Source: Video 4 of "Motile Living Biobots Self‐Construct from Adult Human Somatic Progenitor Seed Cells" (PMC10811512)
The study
The authors grow normal human bronchial epithelial cells, without genetic modification, in Matrigel for 14 days, dissolve the gel, and keep the spheroids in low-adhesive dishes in liquid medium with retinoic acid. They then study the spheroids' shape, cilia and behaviour.

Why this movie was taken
It belongs to the basic description of behaviour in a bare dish, with no other tissue present. For this analysis bots were filmed in groups of 4 or 5. This is listed as the lower-zoom, broader-arena view. Single grey-scale panel, with no fluorescent marker apparent; the imaging mode is not stated for this movie. Anthrobots in the paper are about 30 to 500 µm across. Scale bar 200 µm. Listed timing: one image every 2.5 s for 100 min, shown at 40 frames per second; the file's frame count does not clearly match this, and no clock is printed, so the real interval between frames is unsure.

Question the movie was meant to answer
What, if anything, does each Anthrobot do over time in the arena, and do individuals differ?

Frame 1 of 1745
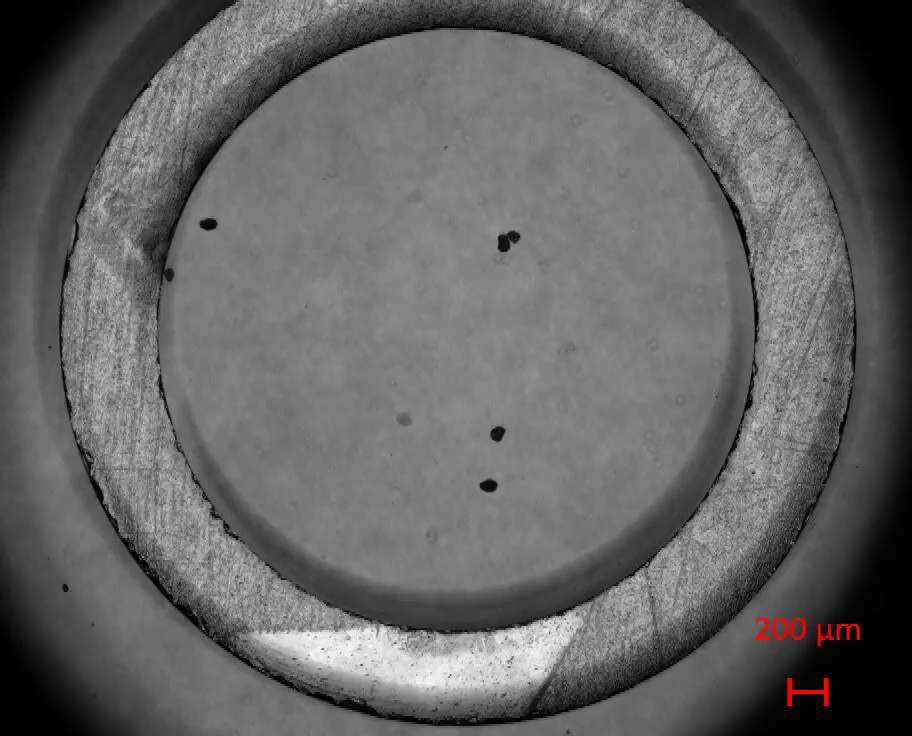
Each Anthrobot is a small ball of human bronchial epithelium, probably made of progenitor, secretory and multiciliated cells joined by epithelial junctions. In the airway, multiciliated cells beat coordinated cilia to sweep mucus along. Transferring spheroids from Matrigel to low-adhesion medium with retinoic acid favours cilia on the outer surface, where beating pushes on the surrounding liquid and can move the whole body. No muscle or nervous system is involved, so the path should depend on how many cilia a bot carries, where they sit and which way they beat: lopsided thrust would give circling, better-aligned thrust straighter travel, and cancelling thrust little net movement. The experiment asks which of these each bot does with no other tissue to steer it.

At the start, the bots are dispersed across a ring-walled arena about 3 mm wide. Most are compact, opaque and slightly elongated, the larger ones roughly 90–100 µm long and the smaller ones about 70 µm, toward the small end of the reported range. Two touch each other, two lie separately in the lower half, and one sits near the wall, with a smaller dark body against it. A fainter body may be out of focus or debris, so the bot count is uncertain. Cilia are unresolved at this zoom, and one frame cannot show who is motile; displacement and turning will have to reveal that.

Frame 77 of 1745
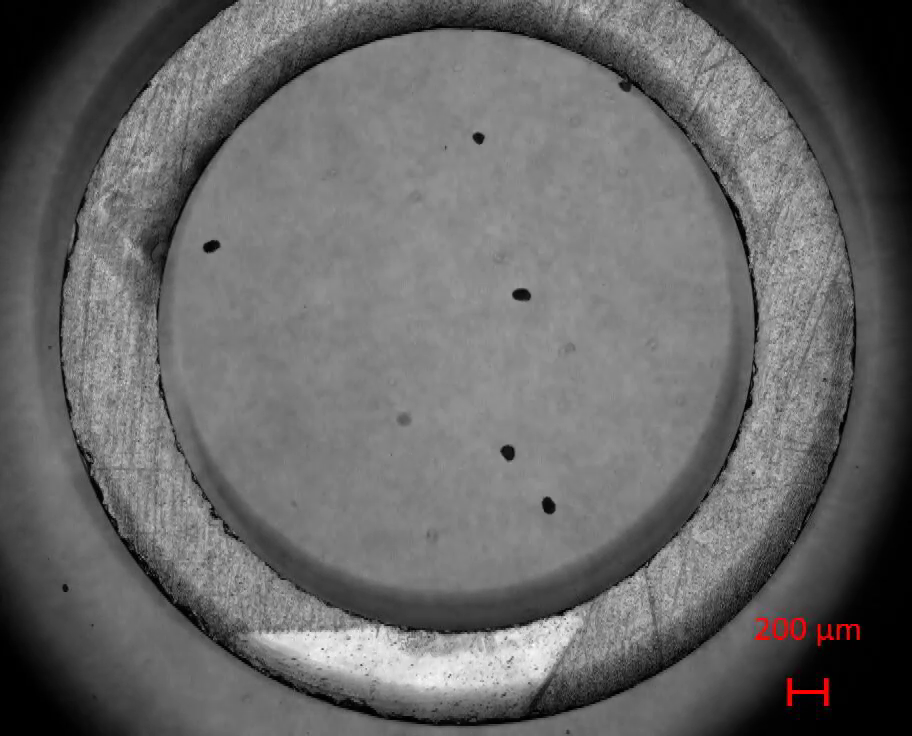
Six bots are driving themselves, and each moves differently, as expected if each carries its own pattern of cilia. They move in unrelated directions while the faint body stays put, so bulk flow cannot explain it; that body is stuck debris or a non-motile spheroid. The small body against the wall is a motile bot: it follows the wall clockwise for about a third of the circumference, roughly 2.9 mm (about 15 µm/s if frames are 2.5 s apart), held there either by its own thrust or by the flow its cilia set up next to the wall.

The touching pair separates by about frame 10, so they were not fused. The larger partner then loops clockwise about every 20 frames on an orbit near 240 µm wide, while the smaller loops counterclockwise about every 30 frames on one near 440 µm, at 15–18 µm/s. Steady thrust with opposite sideways imbalance would do this. The lowest bot circles counterclockwise, brushes the central lower bot around frames 16–22, stops and pivots on one spot during frames 34–49, then resumes loops about 340 µm wide, so a halt need not mean lost propulsion. The central lower bot and the one near the wall circle so tightly, within about 110 µm, that they gain almost no ground; the near-wall bot changes sides about every three frames, fitting a loop of roughly six frames.

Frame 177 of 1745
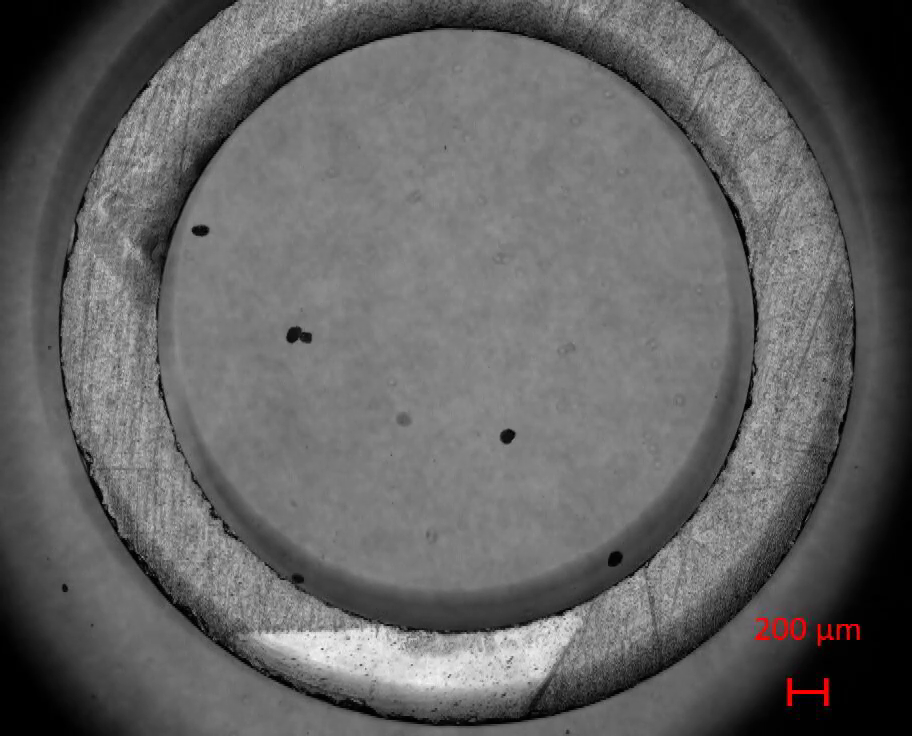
Two Anthrobots have met and now move as one body. The larger partner of the original pair had been looping clockwise on a slowly widening orbit, and the smaller counterclockwise on one about 700 µm wide. They touch at about frame 148, then travel roughly 900 µm still in contact, at about 14 µm/s (2.5 s per frame), while their shared axis swings counterclockwise by nearly half a turn. Adhesion or mutual trapping by ciliary flow could hold them; their earlier separation suggests a reversible hold. Joining probably sums their thrusts: the pair's path bends counterclockwise, the smaller partner's sense rather than the larger's.

The lowest bot traces a regular counterclockwise loop about 350 µm wide every 23 frames, its long axis turning with the path, which favours a stable asymmetric cilia layout over random wandering. The central lower bot and the one near the wall keep circling within about 110 µm.

The wall-follower keeps its direction for another half circumference, about 4.5 mm (18 µm/s if frames are 2.5 s apart), so its bias is persistent.

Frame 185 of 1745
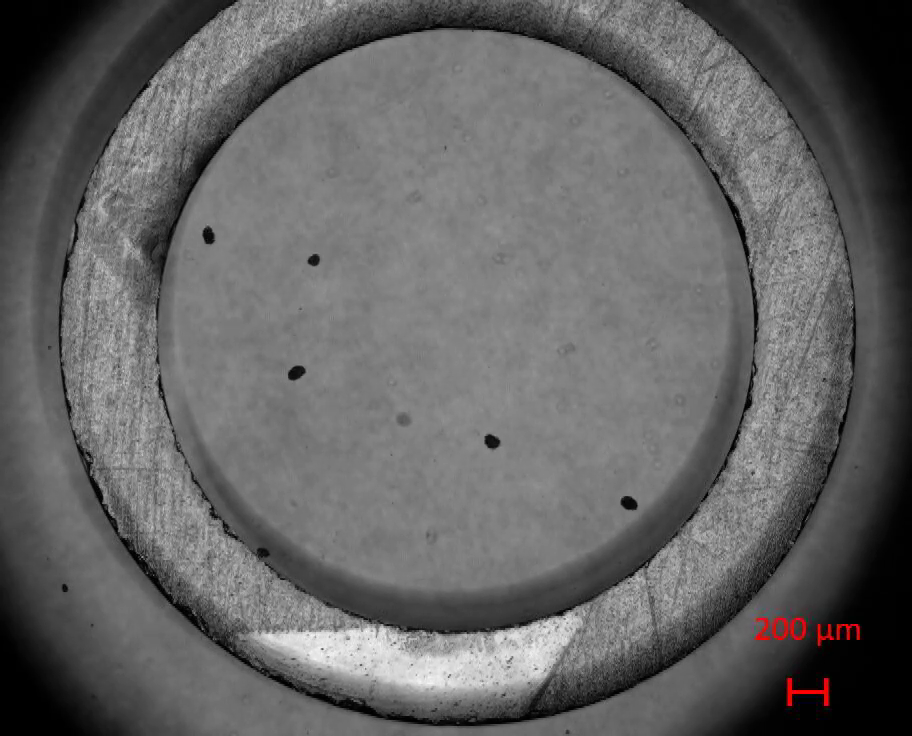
The joined Anthrobots come apart, confirming that their hold was reversible. They still touch at frame 178, are about 200 µm apart by frame 181 and nearly 600 µm apart by frame 185, after about 30 frames of contact. That is probably too brief for lasting epithelial junctions; weak adhesion or flow trapping fits better, with their own thrust likely prising them apart as they turned. In other ciliated airway spheroids, beating cilia on the surface kept pushing partners apart and prevented stable merging (PMC12467051). The smaller partner covers about 400 µm, at up to 32 µm/s (2.5 s per frame), and the larger about 200 µm, so they leave with unequal propulsion.

The lowest bot leaves the wall region, its path and long axis both turning counterclockwise as before. The central lower bot and the upper near-wall bot swing through tight arcs, staying within about 100 µm, consistent with strongly lopsided thrust. The wall-follower continues in its established direction for about 230 µm.

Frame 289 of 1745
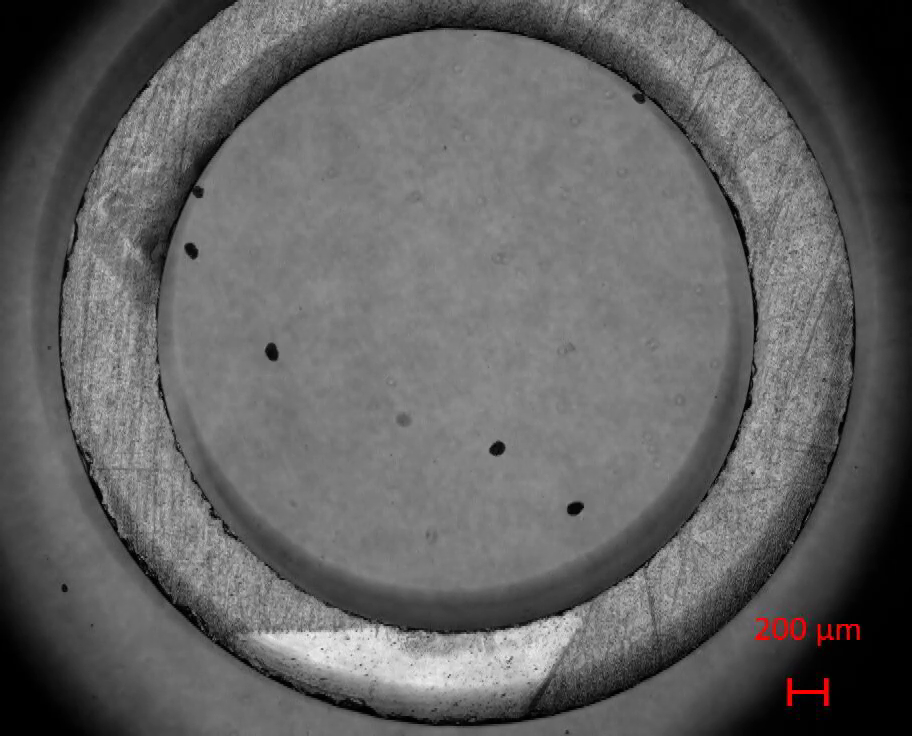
The smaller former partner stops swimming freely once it reaches the wall and another bot. Until about frame 235 it makes counterclockwise loops roughly 700 µm wide at 21 µm/s (2.5 s per frame). It then meets the arena's upper left edge, where the wall-follower runs into it at about frame 244. The wall-follower is thrown off, cuts across open liquid at about 34 µm/s, and rejoins the edge by frame 256, still going clockwise. The bot that stays slips back about 200 µm at only 2–4 µm/s. The traveller is the narrower of the two both before and after contact, so they did not swap. The lingering bot's thrust may point mostly into the wall, or weak adhesion may hold it.

The wall-follower completes about half the circumference at about 18 µm/s overall. Its burst away from the edge suggests that wall contact normally slows it.

The lowest bot keeps looping counterclockwise, about every 25 frames and 380 µm wide, as a fixed, lopsided cilia layout would predict. The larger former partner has resumed looping alone, clockwise about every 21 frames, so contact left no lasting effect on its ability to move. The central lower and upper near-wall bots still circle within about 120 µm.

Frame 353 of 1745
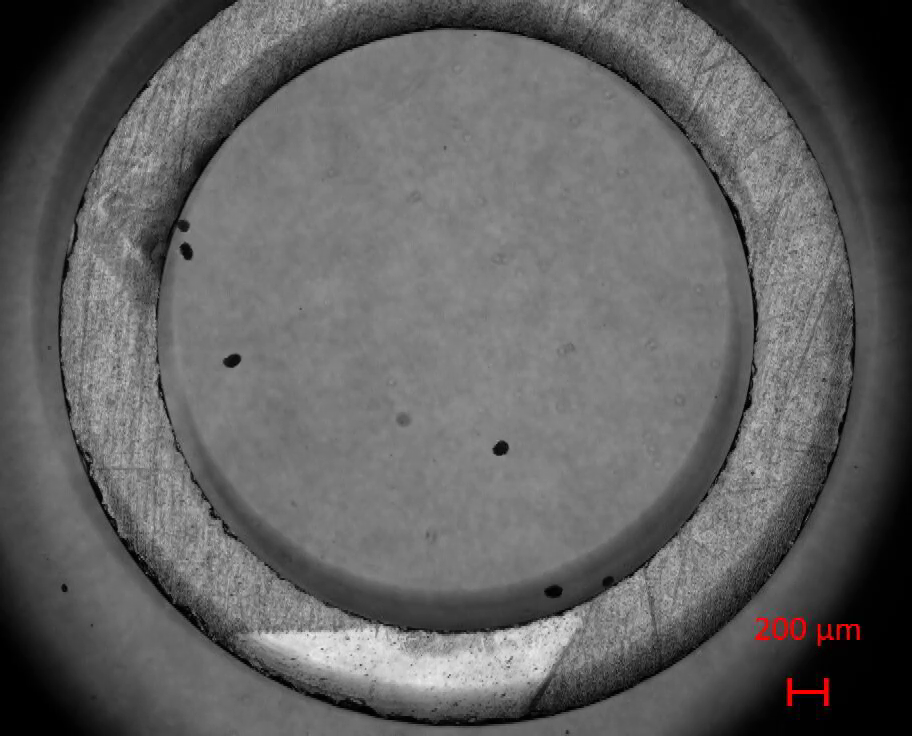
The two roaming loopers keep regular orbits, so their ciliary thrust is probably steady as well as lopsided. The larger former partner swaps between opposite sides of a roughly 330 µm orbit about every 11 frames, its axis turning with it, in a clockwise loop of about 23 frames. The lowest bot loops counterclockwise in about 26 frames. Both travel at roughly 17–18 µm/s at 2.5 s per frame, close to the wall-follower, which covers another 2.8 mm clockwise at about the same pace. Similar progress can therefore come with different paths, depending on turning and wall contact.

The lingering wall bot slips about 190 µm counterclockwise in bouts separated by pauses, ending beside the near-wall bot without clear contact. Weak thrust along the wall, intermittent adhesion or its neighbour's ciliary flow could explain this. The near-wall and central lower bots still circle within about 110 µm.

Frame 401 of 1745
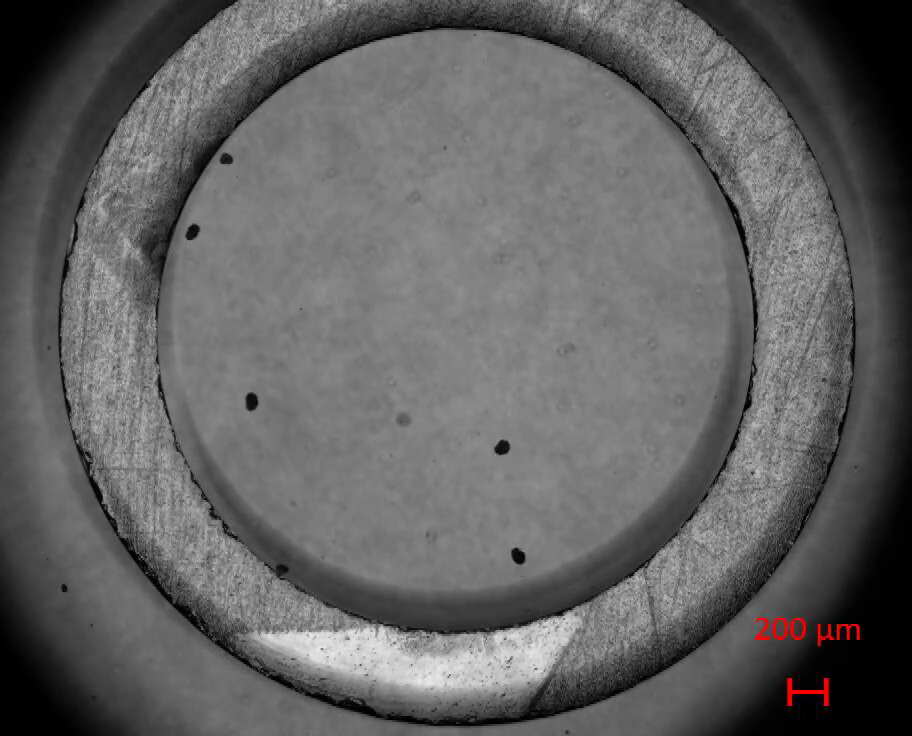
The two roaming loopers turn in opposite senses, so each probably has its own handed imbalance in ciliary thrust. The larger former partner circles clockwise in about 26 frames on an orbit roughly 400 µm wide, while the lowest bot completes almost two counterclockwise circuits, about 27 frames each.

The lingering wall bot reverses: after pausing beside the near-wall bot, it moves about 400 µm clockwise, mostly during frames 361–377, then nearly stops. Permanent adhesion is therefore ruled out, and a fixed bias along the wall is unlikely. Its neighbour swings close by just beforehand, so ciliary flow could have pushed or reoriented it, but spontaneous turning is equally possible.

The wall-follower passes the lowest bot and continues clockwise for 1.7 mm, but slows over the last 16 frames to about 10 µm/s (at 2.5 s per frame), perhaps through wall friction or a tilt in its thrust. The central lower and near-wall bots still circle within about 100–150 µm.

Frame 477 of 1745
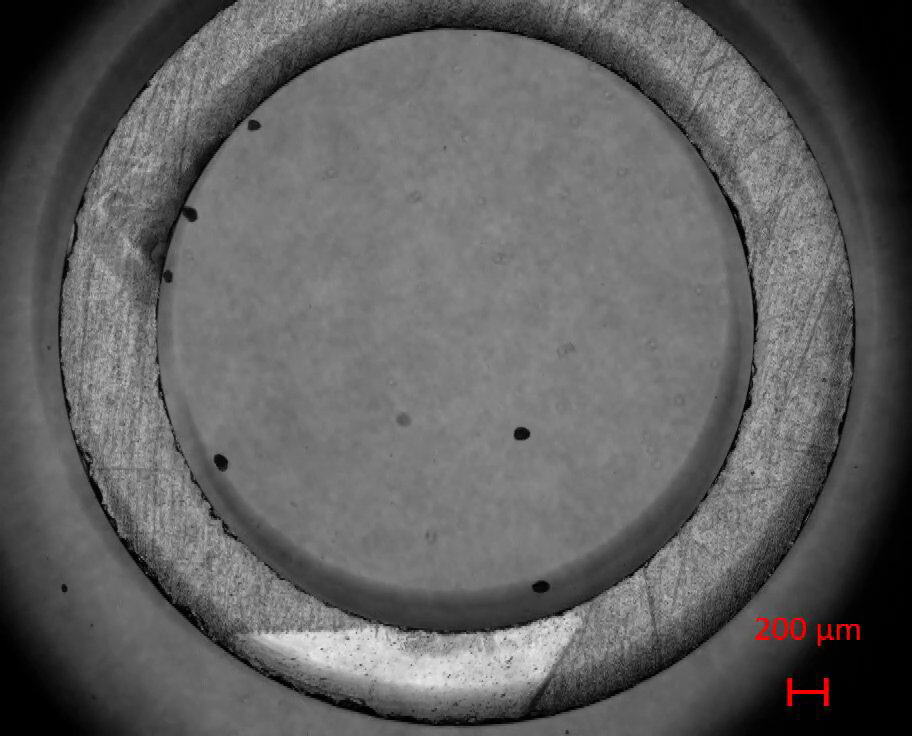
The near-wall Anthrobot stops dead. It keeps circling in its tight orbit until frame 454, then from frame 457 presses against the wall with neither travel nor rotation. Snagging, adhesion or thrust pinned into the wall would stop both at once; a failure of its cilia cannot be excluded.

The larger former partner is loosening its turn while keeping its pace. Through about frame 426 it still swaps sides of a tight orbit, but then makes roughly a quarter circuit clockwise every 13 frames, on a loop about 700–900 µm wide that ends near the left wall. At about 17 µm/s (2.5 s per frame), propulsion has barely changed, so the sideways imbalance in its thrust has probably fallen, perhaps through a tilt of the body. Its orbit is therefore less fixed than earlier notes implied, whereas the lowest bot still repeats its 24–25-frame loop.

The wall-follower continues clockwise for about 1.6 mm but averages only about 8–9 µm/s, standing still during frames 418–427 beside a rough stretch of ring. Friction or snagging fits better than failing cilia, since it recovers to 8–12 µm/s. The lingering bot creeps about 230 µm clockwise; the central one still circles in place.

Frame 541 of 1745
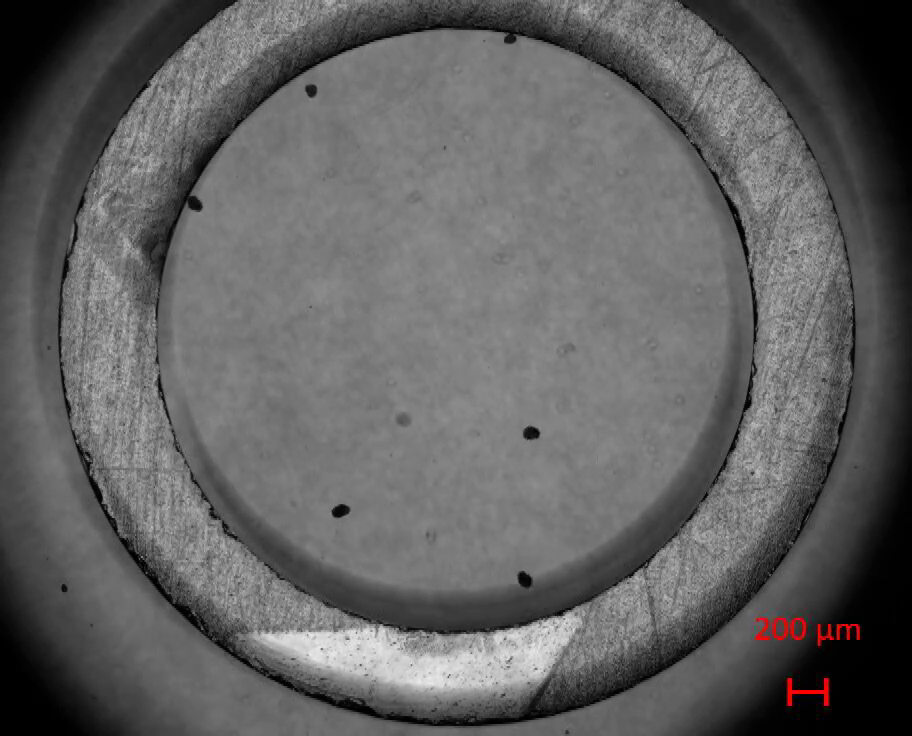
The wall-follower collides with two neighbours, and contact changes what each does. At frames 484–487 it touches the stalled near-wall bot, leaves the edge, makes a short excursion into open liquid and is back by frame 493. The near-wall bot begins to turn again at that contact, but now pivots slowly in place, about once every 30 frames, instead of circling; it was probably still driven but caught on the wall. The wall-follower then squeezes between the lingering bot and the wall (frames 499–508) and continues clockwise, so contact does not always dislodge it or attach it. It averages about 15 µm/s (2.5 s per frame), supporting local drag over failing cilia earlier.

The larger former partner keeps widening its turn without losing pace. It skirts the left wall, crosses open liquid and curves back down, completing most of a clockwise loop about 1.1 mm wide at roughly 17 µm/s, with its long axis turning along the path. Because the broad curve persists away from the wall, contact alone cannot explain it; a gradual change in ciliary balance or body tilt is more likely. It passes the faint body around frame 530 without visibly moving it.

The lingering bot creeps about 340 µm clockwise. The lowest bot loops slightly faster, about every 22 frames; the central bot still circles within about 130 µm.

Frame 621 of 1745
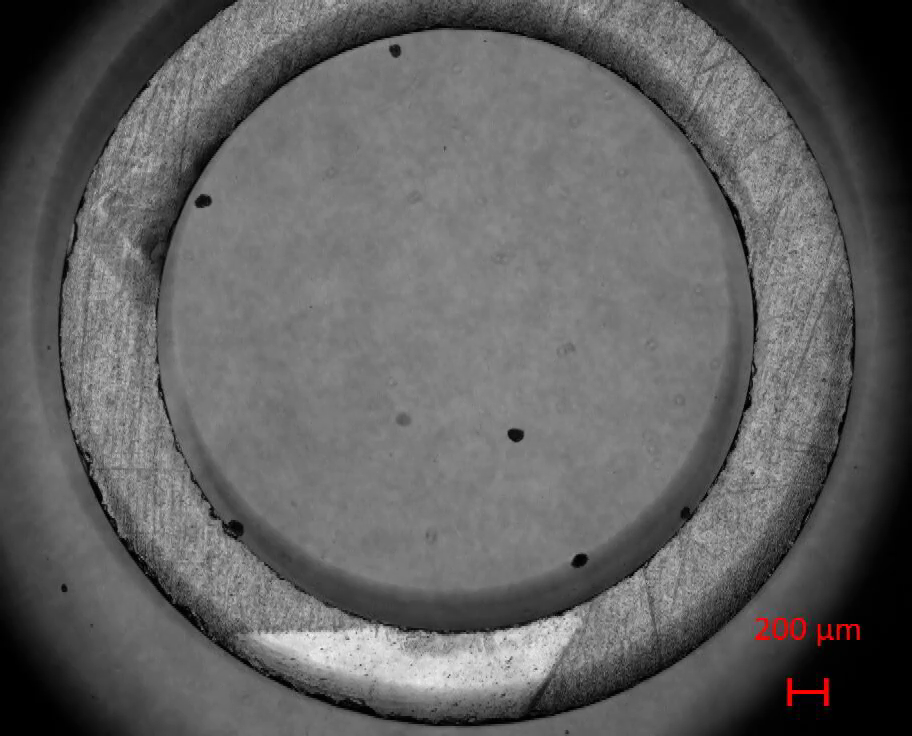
Both roaming Anthrobots stop travelling, showing that net movement depends on surroundings as well as ciliary thrust. The larger former partner reaches the lower left wall by about frame 550, slides roughly 370 µm clockwise, and from frame 568 stays lodged against a jagged stretch of ring, neither moving nor turning. Snagging or adhesion is likely, close to where the wall-follower stalled earlier; beating cilia could also pin it there, and a loss of beating cannot be excluded.

The lowest bot halts within a few frames, at about frame 556, roughly 190 µm short of the lower right wall. Its long axis keeps turning counterclockwise, about once every 36 frames, so it is probably still propelling itself but tethered at one point, perhaps by adhesion to the dish. The abrupt halt suggests capture rather than gradual weakening.

The wall-follower passes through another 2.9 mm clockwise at about 15 µm/s (2.5 s per frame), so drive has not failed across the arena. The lingering bot now creeps steadily, about 450 µm clockwise. The near-wall bot keeps pivoting in place, while the central bot circles within about 100 µm.

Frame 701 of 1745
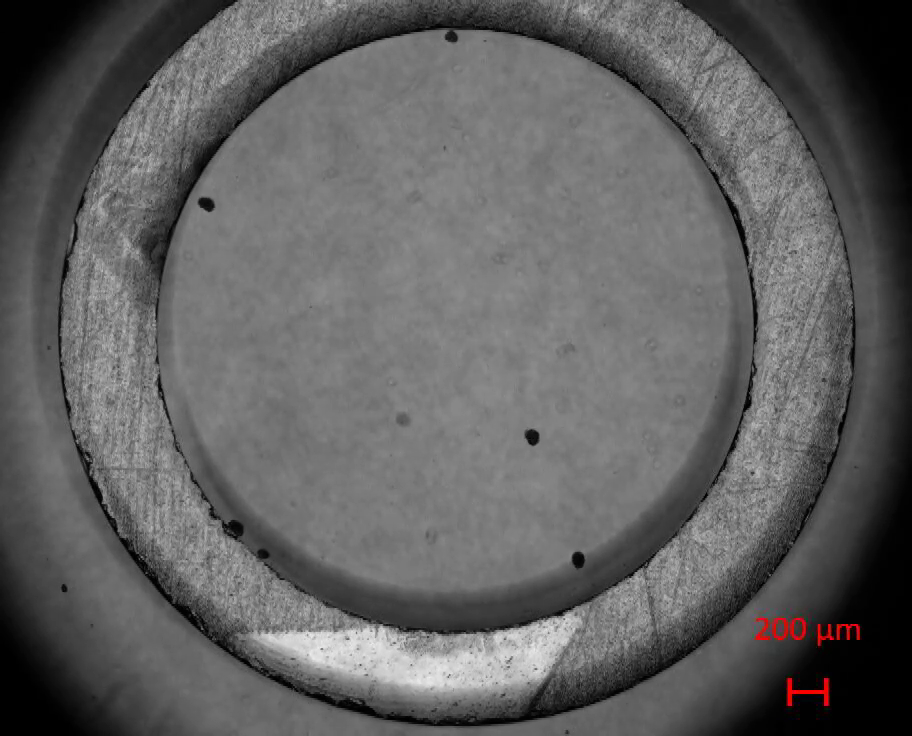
The two Anthrobots that stopped roaming are probably stopped for different reasons. The lowest bot stays within about 15 µm of one point, but its long axis turns counterclockwise through about two full circuits. Its cilia are therefore probably still giving steady, lopsided thrust that now turns it in place. The larger former partner shows neither displacement nor rotation against the jagged ring. That supports snagging or adhesion rather than loss of travel alone, though failed cilia remain possible.

The wall-follower passes about 150 µm from the lowest bot without visibly moving it, so any ciliary flow between them is weak at that range. It covers 2.4 mm clockwise at 11–15 µm/s (2.5 s per frame), then slows to about 6–9 µm/s, stopping short of contact with the lodged bot. Rough wall or its neighbour's flow could cause the slowing.

The lingering bot creeps another 300 µm clockwise. The near-wall bot still pivots in place, and the central bot still circles within about 100 µm.

